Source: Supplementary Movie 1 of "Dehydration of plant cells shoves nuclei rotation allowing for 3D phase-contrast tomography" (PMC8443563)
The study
The authors let a single layer of living onion epidermal cells, held between two glass slides at 20 °C and 35% humidity, lose water slowly, and film it by off-axis digital holography (532 nm laser, 25× objective).

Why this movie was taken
It is the basic time-lapse of the drying cell layer. No dye or marker is used. Lower left: quantitative phase map; grey level is optical phase (−8 to 12 rad), which depends on refractive index and thickness; axes in µm. Three cells are numbered. Red outlines are cell walls; green, cyan and yellow outlines, when drawn, are the protoplasts of cells 1, 2 and 3. Top left: normalised global image contrast (blue data, red fit). Right: time derivative of that fit, then protoplast area as a percentage of cell area for each cell. Vertical lines, labelled Plasmolysis 1 to 3, are times the authors assigned. There are 203 frames, one every 6 min, with a clock from 0 to 1212 min.

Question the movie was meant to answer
How do the image contrast and the outlines of the cells and their protoplasts behave over about 20 h of drying?

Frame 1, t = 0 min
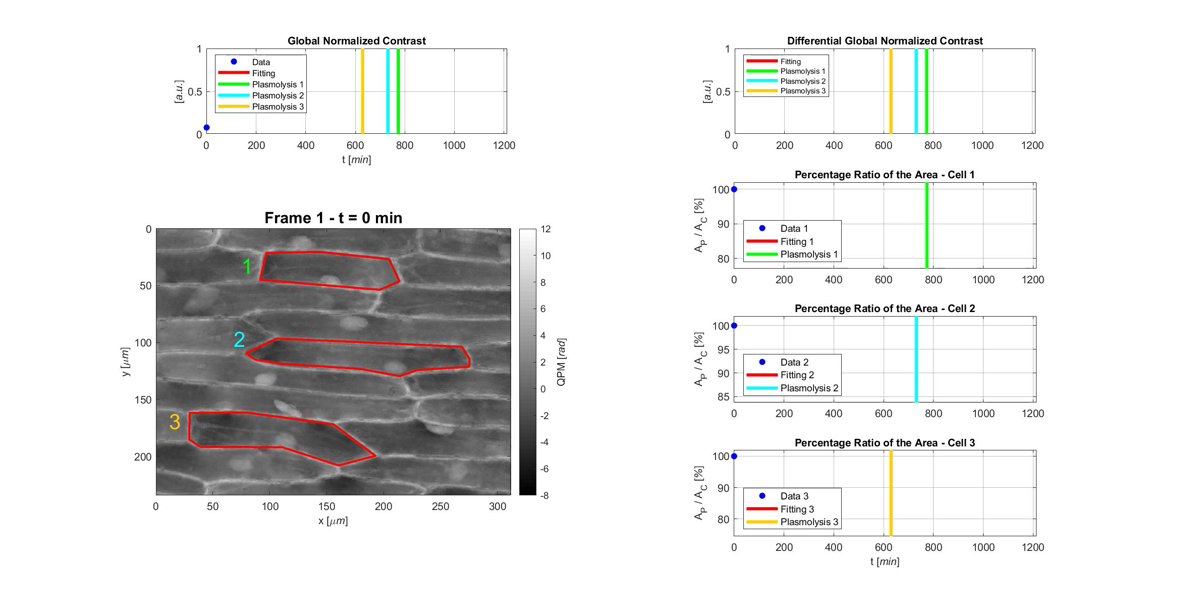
Each onion epidermal cell is essentially a large vacuole wrapped in a thin layer of cytoplasm and enclosed by a wall. Solutes in the vacuole draw in water, and the resulting turgor presses the plasma membrane against the wall and keeps the elongated cells taut. Slow drying should pull water out across tonoplast, plasma membrane and wall, concentrating the sap and lowering turgor. The experiment asks what gives way then: the protoplast may detach from the wall (plasmolysis), or wall and protoplast may shrink together, as often happens when plant tissue dries in air. The ratio of protoplast to cell area separates these, since it falls only if the protoplast shrinks more than its wall.

For now the protoplasts fill their cells. No gap is visible inside the walls, no separate protoplast outline is drawn, and all three ratios start at 100%. The dark, fairly even interiors fit dilute vacuolar sap, while the oval nuclei, several lying against side walls as a large vacuole would force them to, delay light more because they are denser in protein and nucleic acid, or locally thicker. Faint strands in cells 1 and 3 are probably cytoplasm. Global contrast is low, about 0.1. The cells look hydrated and probably turgid, though phase does not measure pressure.

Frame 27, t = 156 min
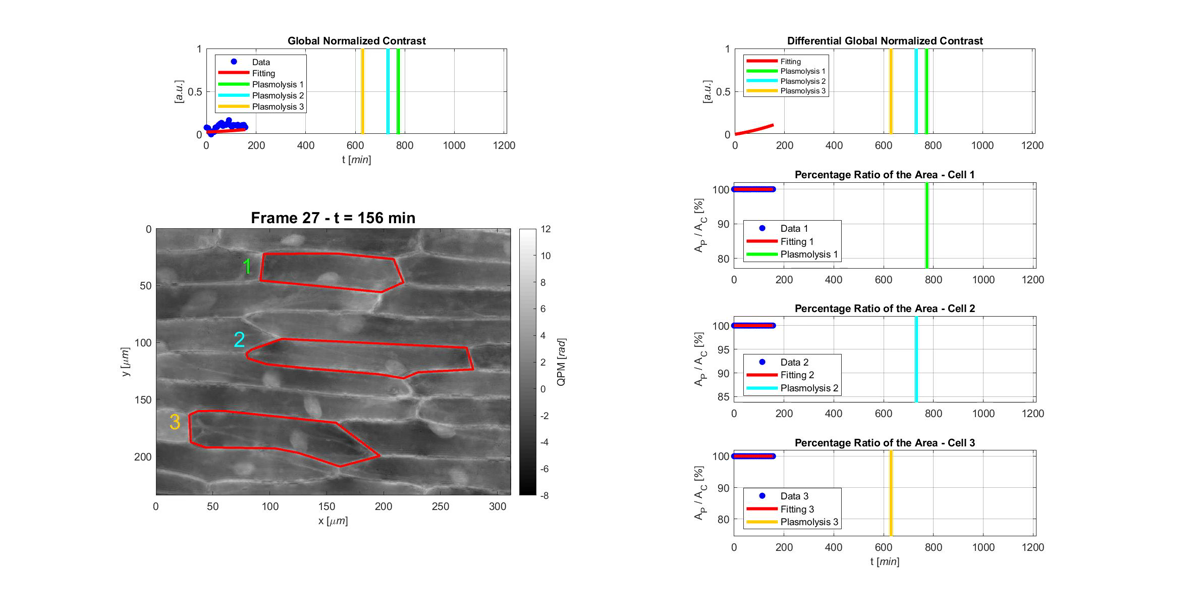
The cells are still well hydrated enough for protoplasts to stay against their walls: all three area ratios remain at 100%, no gap opens inside the walls, and the cells show no clear shrinkage. Any water lost so far has probably come from surrounding films and walls or lowered turgor slightly, and a view from above would also miss cells thinning in depth.

The nuclei are nevertheless on the move. The one in the unlabelled cell bordering cell 3 travels about 20 µm lengthwise and turns steeply across its cell, the one in cell 3 shifts about 9 µm the same way and turns too, and cell 2's tilts away from its side wall. Cell 1's nucleus stays close to its side wall but shows a broader face. The fine strands in cell 3 also rearrange. In tobacco leaf epidermis, myosins on actin move organelles and can indirectly affect others (PMC13680970), so these cells are probably alive and streaming, although several nuclei turning together could also reflect a shared mechanical or osmotic change.

Contrast wavers around 0.1 without a sustained rise. The climbing derivative comes from the fitted curve, which lies below most points, so it is weak evidence for drying yet.

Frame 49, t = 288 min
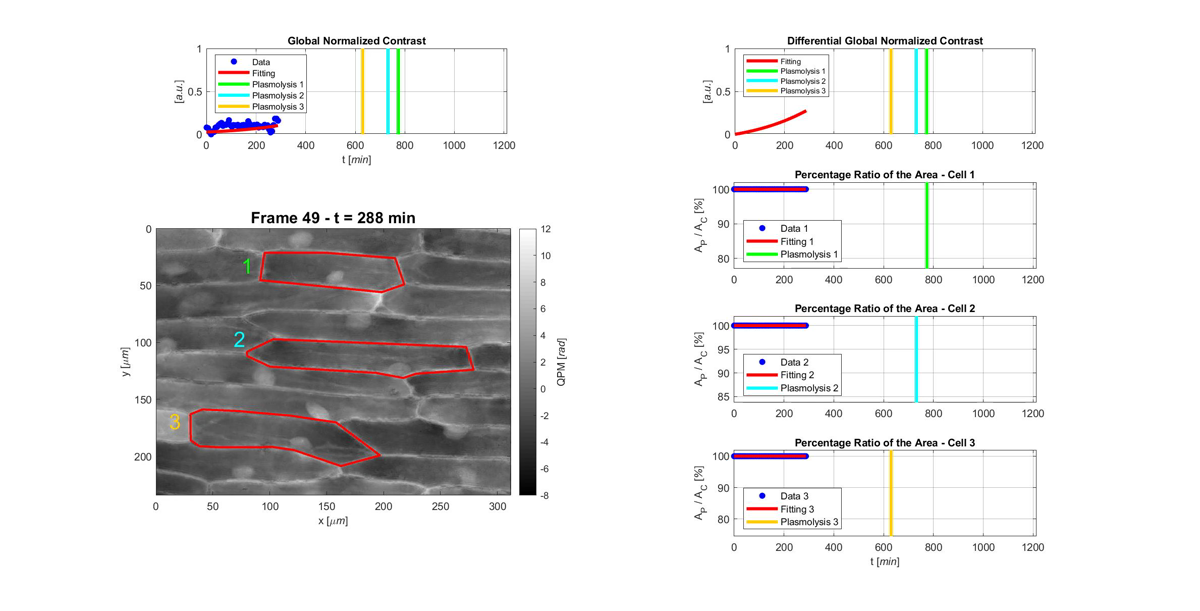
The protoplasts are still holding against their walls after almost five hours. No gap opens, the cell outlines show no lasting contraction, and all three area ratios stay at 100%. Water loss may already be lowering turgor, but a stiff wall can absorb that with little change in outline.

The nuclei keep turning, and they do so nearly together. The one in the cell bordering cell 3 swings from a steep position to lie roughly lengthwise along the shared wall, and cell 3's own nucleus swings back in the same period. The nuclei of cells 1 and 2 broaden to a full face near 200–240 min and then narrow again. The nuclei of cells 1 and 3 travel only a few micrometres meanwhile. Fine strands in cell 3's tapered end fade and later reappear. Motor-driven movement in living cytoplasm could do this, but the common timing makes a shared cause, such as water flow or a change in vacuole depth, equally plausible.

Cell 2 darkens temporarily at its tapered end, then recovers, so its sap is not shown to be concentrating steadily. Contrast likewise dips near 260 min and rebounds to roughly 0.15–0.2, too briefly to establish a trend; the rising derivative still reflects the smooth fit.

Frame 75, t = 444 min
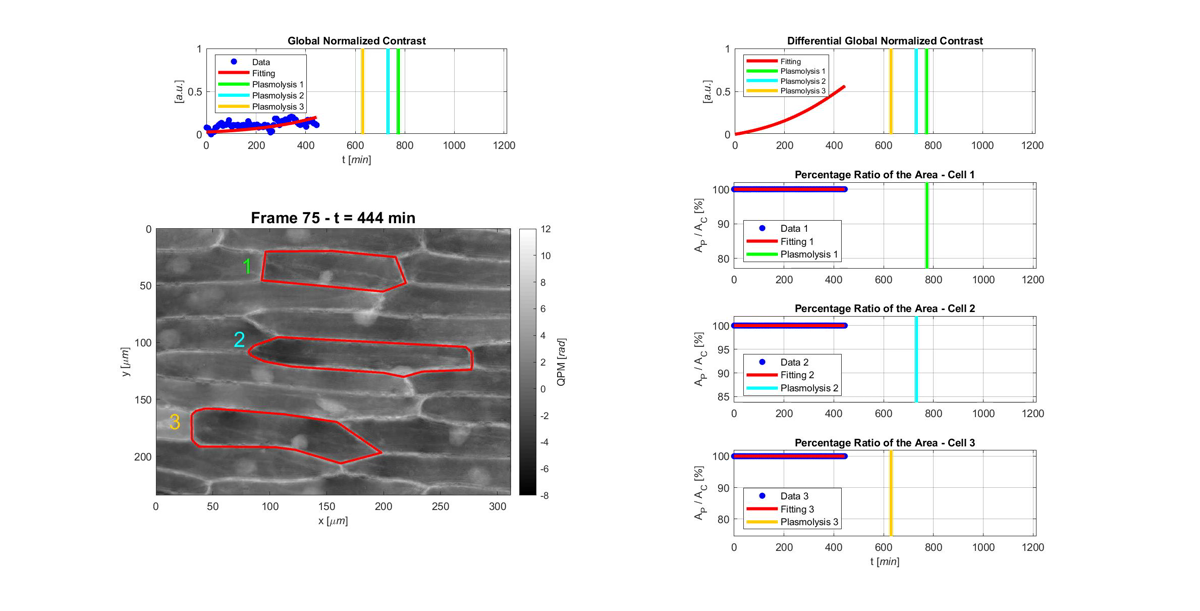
The vacuoles still hold enough water to keep every protoplast against its wall: after more than seven hours no gap opens, all three ratios stay at 100%, and the cell outlines show no lasting contraction. Any loss of turgor so far would be hidden by the stiff walls.

The living cytoplasm continues to rearrange within that fixed boundary. Fine strands change around the nucleus of cell 1, one running obliquely across the cell before fading. They are probably transvacuolar strands, which in Arabidopsis hypocotyl cells carry actin filaments radiating from the nucleus (PMC4844282). The nucleus in the cell bordering cell 3 creeps about 10 µm further along the shared wall, and cell 2's nucleus flattens against its side wall, while cell 3's own nucleus barely moves.

Phase falls at the tapered end of cell 2 and, late on, in the blunt end of cell 3. Concentrating sap alone should raise phase, so local thinning is possible, but so is background drift. Contrast peaks near 0.2 around 340 min, then drops to about 0.1 while the fit climbs past it, so the data do not yet show sustained drying.

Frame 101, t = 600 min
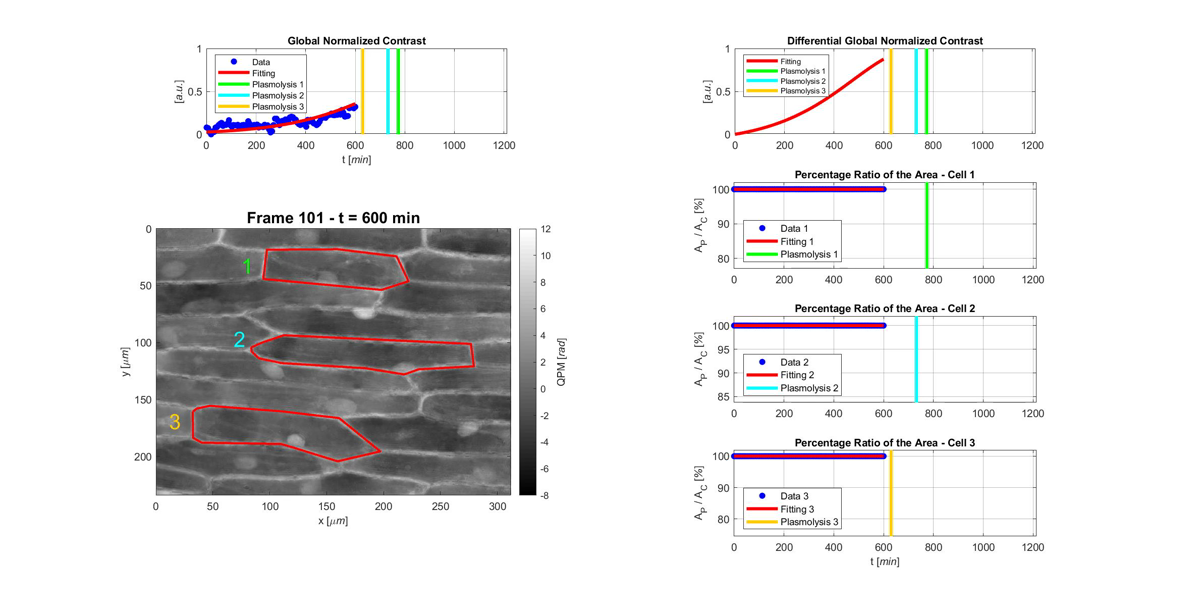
The first sustained optical change appears while every protoplast still fills its wall. Global contrast climbs from about 0.13 to 0.24 between 450 and 500 min, pauses, and reaches about 0.32 by 600 min; the points now follow the fit, so the rising derivative carries more weight than before. All three ratios stay at 100%, no gap opens and the cell outlines do not shrink, so whatever changes optically precedes any visible detachment.

Water is probably leaving the vacuoles and the films around the walls, but the spread of phase across the displayed map does not rise with the contrast curve, so the curve cannot be tied to sap concentration. Concentrating sap would raise phase and thinning cells would lower it, so the two could partly cancel. Cell 2's dark tapered end brightens by about 1 rad by 600 min, which fits more concentrated sap but also background drift.

The cytoplasm remains mobile: strands in cell 1 change course, its nucleus becomes fainter and small specks appear near it, perhaps organelles gathering. The nucleus in the cell bordering cell 3 rounds up and travels on, now some 50 µm from where it started, a distance that favours transport along the cell over passive settling. Cell 3's own nucleus drifts about 5 µm back toward the blunt end. Nothing yet marks cell 3 as nearest to plasmolysis.

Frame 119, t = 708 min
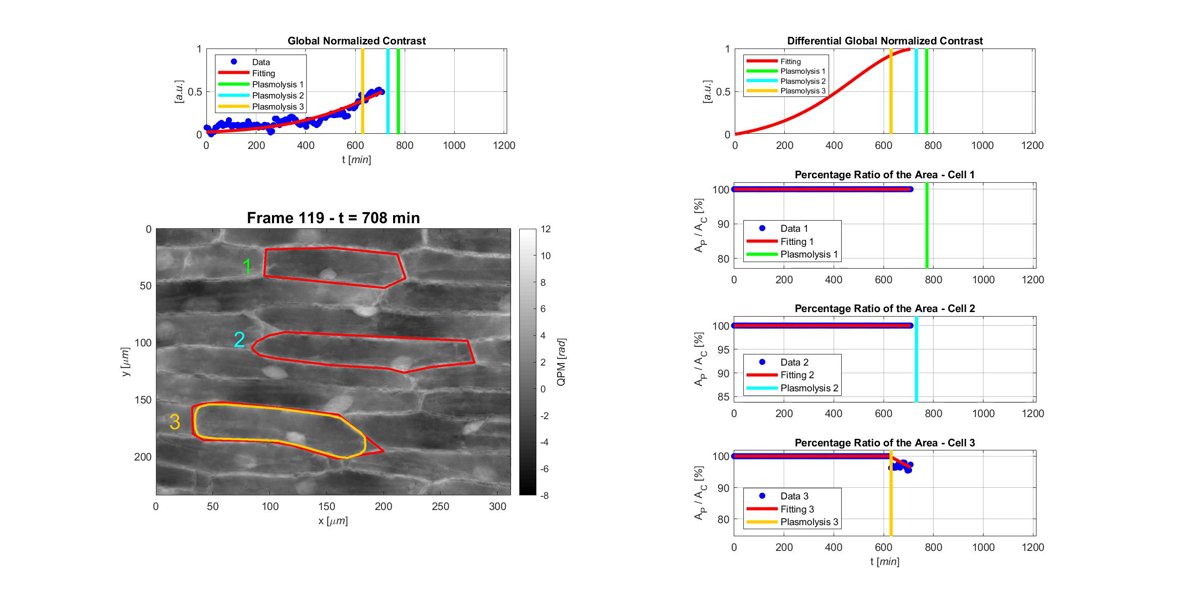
Cell 3 begins to plasmolyse: its protoplast withdraws from the tapered tip while the wall stays in place. The tip retreats from about 630 min, mostly by 654 min, then more slowly to roughly 15 µm by 708 min, leaving a rounded end. Turgor there has probably reached zero, so further water loss shrinks the protoplast inside a wall too stiff to follow. Detachment at a sharp corner, followed by rounding, fits membrane tension overcoming local adhesion.

The area ratio steps to about 97%, then wavers near 96–98%; part of that step may come from drawing the new outline just inside the wall. The vacated tip shows no abrupt phase change, so it probably holds liquid rather than air, which would also explain why the wall has not been pulled inward.

Cells 1 and 2 remain at 100%, so cells differ in sap concentration, adhesion or local drying. Cell 1's nucleus regains its contrast but keeps its place beside the side wall, and cell 3's hardly moves as the tip retreats, so this early withdrawal leaves the nuclei undisturbed. Contrast reaches about 0.5.

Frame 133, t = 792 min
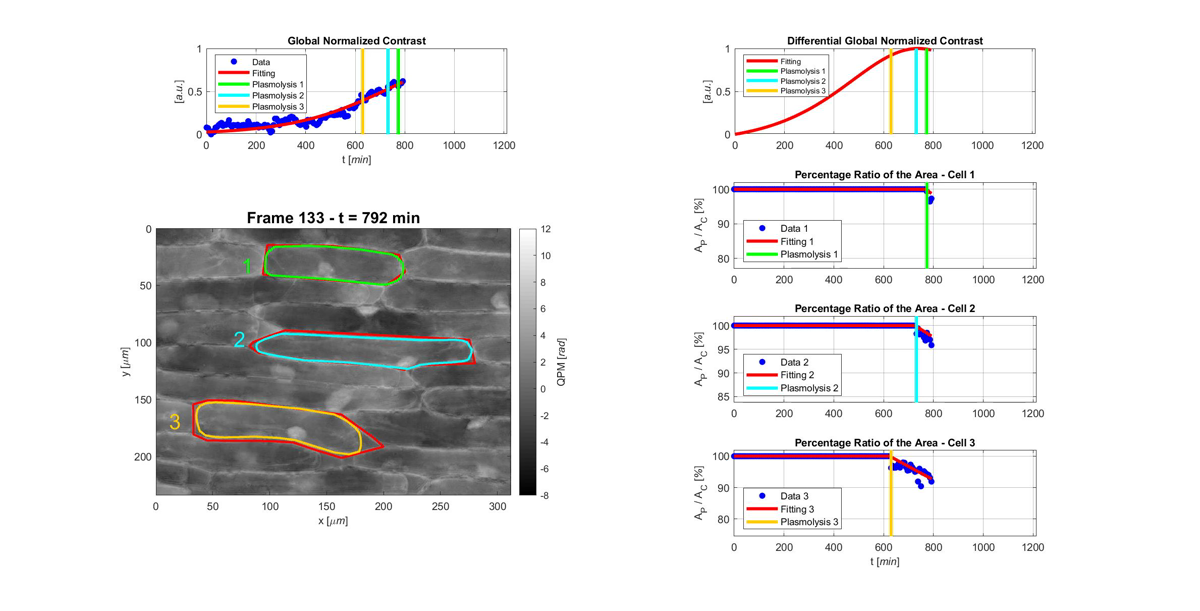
Plasmolysis now spreads from cell 3 to the other two cells. Cell 2's protoplast leaves its tapered tip and the corners of its blunt end by 738 min, and cell 1's rounds away from its corners by 780 min, while their walls keep their shape. Unlabelled neighbours near cell 2's blunt end also draw back, leaving curved membranes inside their end walls. Water loss has probably taken each cell past zero turgor at a slightly different time, reflecting differences in sap concentration, wall adhesion or local drying. All three protoplasts stay mostly convex, suggesting that the membrane lets go easily at corners.

Cell 3 keeps shrinking, to about 92%, against roughly 96% in cell 2 and 97% in cell 1. Its brief drop to 90–92% near 740–750 min reverses within minutes, so it more likely reflects outlining than water re-entry.

Contrast reaches about 0.6, and its fitted rate peaks near cell 2's onset. Cell-by-cell detachment may contribute, but a global measure cannot show that. Cell 1's nucleus holds beside its wall until about 760 min, then turns and moves about 3 µm inward just as its own protoplast detaches, so the release of the membrane may have moved it.

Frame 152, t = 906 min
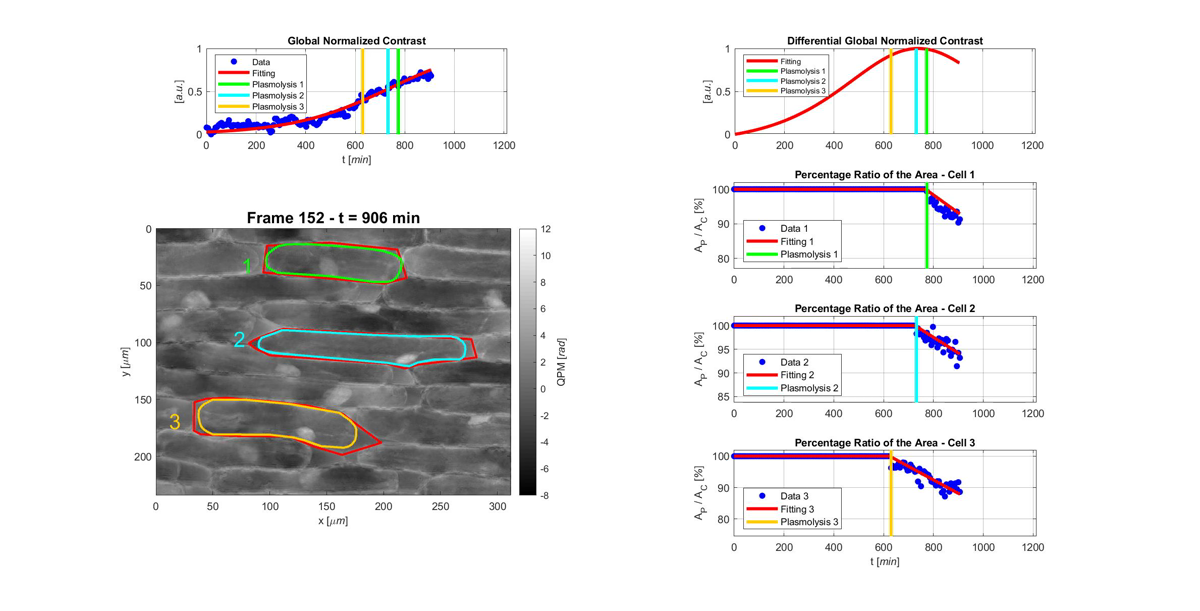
All three protoplasts keep losing area inside walls that hold their shape, so plasmolysis is progressing rather than the cells collapsing. The membranes withdraw mainly from the end walls and corners and stay close to most of the long sides, so each protoplast shortens into a smooth, rounded sausage. Hechtian strands linking membrane to wall were first described in plasmolysed onion epidermis (PMC4844282); they are not resolved here.

Cell 1, the last to detach, falls fastest, from about 97% to 91%. Cell 2 drifts to about 93–94%. Cell 3 falls slowest, hovering near 90%, but its outlines scatter by about two points either way, so whether it truly slowed is uncertain.

Cell 3's nucleus moves about 8 µm toward the tapered end, against the protoplast's retreat there, and strands beside it change. The retreating membrane is therefore not simply carrying it along; cytoplasmic transport is likely, though flow inside a shrinking vacuole could also push it. Cell 1's nucleus reaches mid-width and broadens, as if turning its face or flattening. Contrast reaches about 0.7, while its fitted rate declines past the peak, suggesting that optical change is slowing.

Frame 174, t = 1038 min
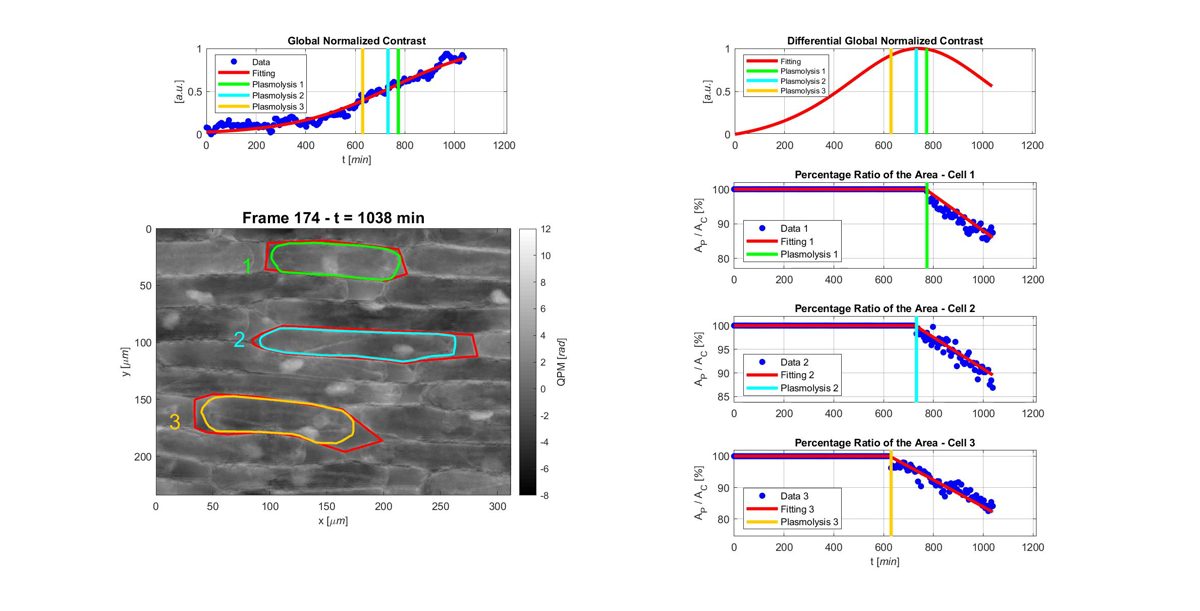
Plasmolysis continues in all three cells while each wall largely keeps its shape. Cell 1 falls from about 91% to 87%, cell 2 from 93–94% to 88% and cell 3 from 90% to 84%, so cells 2 and 3 now lose area slightly faster than cell 1. Such differences could reflect wall adhesion, sap concentration or local drying, and three noisy outlines cannot separate these.

Cell 2's protoplast withdraws most from its blunt end, roughly doubling that gap to nearly 20 µm, and cell 3's also pulls away from its blunt end and corners. Cell 2's nucleus, long pressed to a side wall, leaves it between about 960 and 990 min, then shifts roughly 4 µm toward the tapered end by 1026 min. That is the direction in which its blunt-end membrane is retreating, so either the membrane or cytoplasmic transport could move it. Strands near the nuclei of cells 2 and 3 become clearer, probably bundled cytoplasm.

Contrast climbs from 0.7 to about 0.95 by 966 min, then hovers around 0.9 while the protoplasts keep shrinking, so it does not simply track detachment.

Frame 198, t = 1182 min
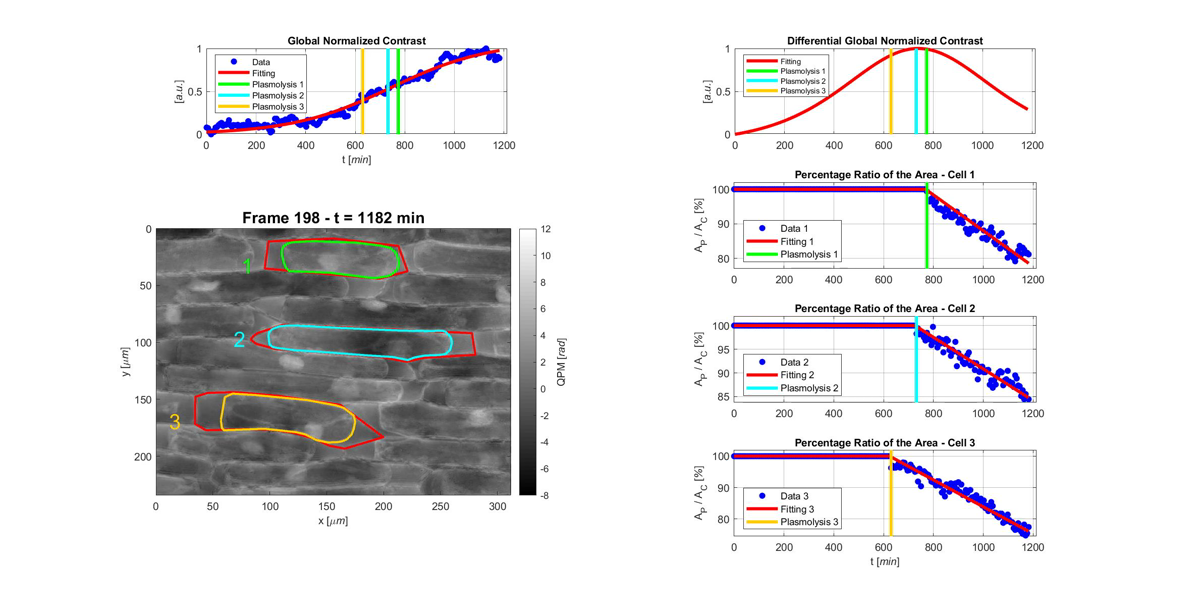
Water is still leaving the protoplasts, but each cell now shrinks mainly from one end. Cell 3 falls fastest, from about 84% to 76%. Its gap at the blunt end widens from roughly 6 to more than 20 µm, while its tapered end, the first to detach, barely moves. Cell 1 also retreats from a single end, reaches about 81% by 1100 min and then scatters around that level; cell 2 draws back mostly from its tapered tip, to about 85%. Membrane probably yields where wall adhesion is weakest, while remaining contacts, possibly along the long sides, hold it elsewhere.

If depth were unchanged, cell 3's sap would be about one-third more concentrated than at detachment, but area cannot show depth. Phase in the vacated spaces stays within about 2 rad of the sap beside them, far less than an air-filled space would give, so they still hold liquid.

Walls keep their outlines, and no protoplast visibly collapses. Cell 2's nucleus fades and spreads to more than twice its apparent area after about 1040 min; it may be turning flat side on, swelling or flattening. Strands in cell 3 still rearrange, suggesting persistent cytoplasm. Contrast nears 1 around 1130 min, then slips to about 0.9, so it levels off while shrinkage continues.

